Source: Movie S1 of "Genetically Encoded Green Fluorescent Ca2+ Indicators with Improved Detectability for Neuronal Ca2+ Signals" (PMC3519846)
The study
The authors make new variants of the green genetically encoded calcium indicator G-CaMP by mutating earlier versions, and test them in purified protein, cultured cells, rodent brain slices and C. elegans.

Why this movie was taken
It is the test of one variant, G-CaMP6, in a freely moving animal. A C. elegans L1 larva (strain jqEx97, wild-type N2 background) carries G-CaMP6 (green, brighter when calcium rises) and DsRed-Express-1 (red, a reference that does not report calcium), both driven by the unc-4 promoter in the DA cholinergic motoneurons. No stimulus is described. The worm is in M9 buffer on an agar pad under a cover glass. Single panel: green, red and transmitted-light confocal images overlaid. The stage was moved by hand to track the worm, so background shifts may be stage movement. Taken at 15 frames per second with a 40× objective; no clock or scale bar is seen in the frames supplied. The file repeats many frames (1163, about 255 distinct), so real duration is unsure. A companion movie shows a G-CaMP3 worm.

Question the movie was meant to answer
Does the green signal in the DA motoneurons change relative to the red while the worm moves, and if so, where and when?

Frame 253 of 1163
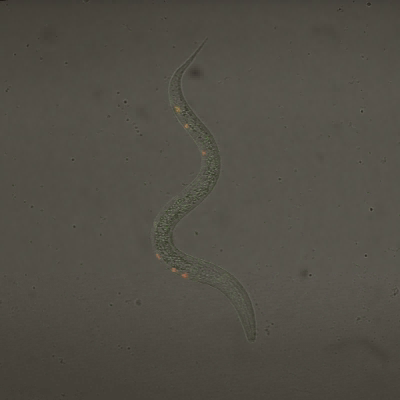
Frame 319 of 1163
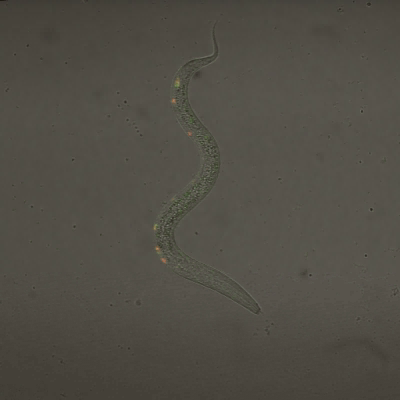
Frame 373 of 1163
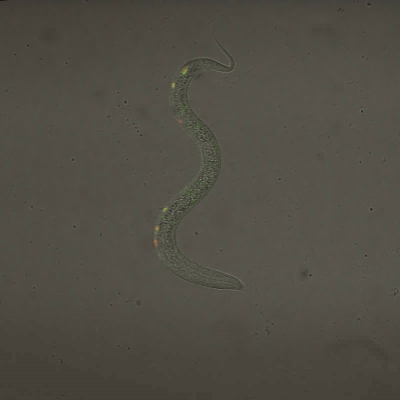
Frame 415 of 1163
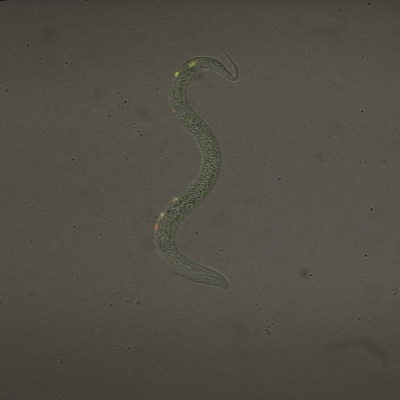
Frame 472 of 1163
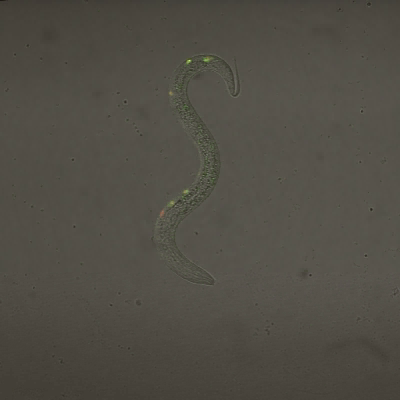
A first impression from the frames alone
Calcium starts at two separated places, about one body wave apart, and recruits cells forward within each group. Seen: the hindmost soma and the rear soma of the anterior group gain G-CaMP6 first (by 253-319), one near the tail dorsal bend and one in the mid-body dorsal bend. The second and third tail cells and the middle anterior cell follow in a forward order. A single wave running tail to head would not start the rear anterior cell before the third tail cell. Inference: a shared command combined with a local bend-phase signal or local oscillators would give two starting points in matching phases. Unequal command input could mimic this.

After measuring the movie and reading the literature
Two motor neuron groups switch on in parallel
In one reversal of one baby worm, calcium rose at nearly the same time in a tail motor neuron and in one much nearer the head, then spread forward inside each group; whether the local body bend sets this order is untested.

A young worm crawling backwards passes a bend from tail to head, and DA motor neurons drive the dorsal muscle for it. This movie shows six labelled somata in two groups of three. The claim was that calcium starts in both groups together and spreads forward in each, set by bend phase.

The claim needs many reversals begun at different postures. That test cannot be run: there is one reversal here and one event in the companion movie, and the companion speaks partly against it.

What is seen, in one reversal: five of six somata rise clearly. The rear anterior cell and hindmost tail cell reach half-rise at frames 287 and 301, not resolved in ratio; in green alone the anterior cell leads. The next cell of each group follows (346 and 374), then the third tail cell (430). The frontmost anterior cell barely responds, so forward order there rests on two cells. Red stays near steady. A single wave at the tail's speed would reach the anterior group near frame 725, so that reading is out. The leaders are 0.45 of a body length apart and the bend wavelength is about half a body.

The cause is untested. Half-rise ranks match entry to the dorsal bend, but with five cells this is weak (exact p about 0.08). Lags run from 64 to 151 frames; T1 starts before its soma is dorsally bent; A2 bends before T1 but rises later; A1 bends and hardly responds; and A3 and A2 stay bright after leaving their dorsal bend. All five rises follow the start of backing, and calcium falls after backing ends though tail cells stay dorsally bent. That suggests a backward-state gate. A shared shut-off is not shown: by ratio the third tail cell falls later than the anterior cells.

In the companion worm a mid-body cell makes a small early rise before the tail cell makes a large one, about 100 frames apart and out of step with their bends. Similar positions lead in both worms, so fixed cell differences or unequal command input remain a serious rival (about 35%, against 55% for gate plus local phase). Bend feedback and local oscillators cannot be told apart.

The source paper plots one cell, DA7, and peak sizes only. The nearest known work makes the result expected: A motor neurons are phase-coupled local oscillators gated by AVA (Gao 2018), and DA4 follows dorsal bends (Faumont 2011). What is left as new is both groups seen together at reversal onset in one intact L1: a modest new case of a known kind.

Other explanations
1. Local oscillators phase-locked by coupling. For: Gao 2018. Predicts the same picture; not separable from bend feedback here. Included in the 55%.
2. A common command with unequal input or threshold fixed by cell identity. For: A1 barely responds; similar positions lead in 2 of 2 worms; poor bend match in Movie S2. Against: forward order in both groups and match with bend entry would be coincidence. About 35%.
3. One tail-to-head wave at constant speed. Against: predicts A3 at 603-782, seen at 287. Under 2%; a wave much faster between the groups than within the tail would need T1 clearly first, which is not seen.
4. Detection order set by brightness. Against: half-rise is scaled to each cell's own range, and dimmer A3 is earlier than T2. Under 5%.
5. Focus, motion, red loss, gut green or codec. Against: red near steady, A1 nearly flat in the same images, keyframes dropped. About 3% for the main pattern; more likely for the small M1 rise in Movie S2, where red also rose.

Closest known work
Nearest: PMC5780044 (Gao 2018; opened in passages). A motor neurons are a chain of phase-coupled local oscillators for backward movement; VA11 precedes VA10, DA7 is antiphase to them; AVA gates them. Same: order among neighbours, distributed start, state gate. Differs: moving-animal imaging of a posterior cluster with premotor cells ablated.
PMC3182168 (Faumont 2011; opened in passages): DA4 calcium is in phase with dorsal bends in freely moving worms, with a GFP movement control. Differs: cells recorded one at a time or locally, no two-site start.
PMC6173582 (Tolstenkov 2018; opened in passages): AS6 and AS7 calcium travels with the body wave, with weaker correlation in reversals. Differs: AS class.
PMC8560089, PMC7338056, PMC5780042, PMC3970007: search hits only, not opened.
Left as new: only the simultaneous view of two DA groups at one reversal onset in an intact L1. L1 DA work outside the open set may exist; two searches did not bring it up.

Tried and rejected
Hinge-fit onsets depended too much on fit window to rank close cells; half-rise fits replaced them. Green-only fits put T1 at 367, ratio fits at 301-348, so T1 against A3 stays open. A shared shut-off was tested and not established. First tracking of Movie S2 slipped at the stage jump near frame 239 and was redone with shift matching; Tb was lost there from about 257 to 385, so the tail order in that worm is not claimed. A first script ran out of memory and was rerun. Not run: tests over many reversals, which these two movies do not hold.

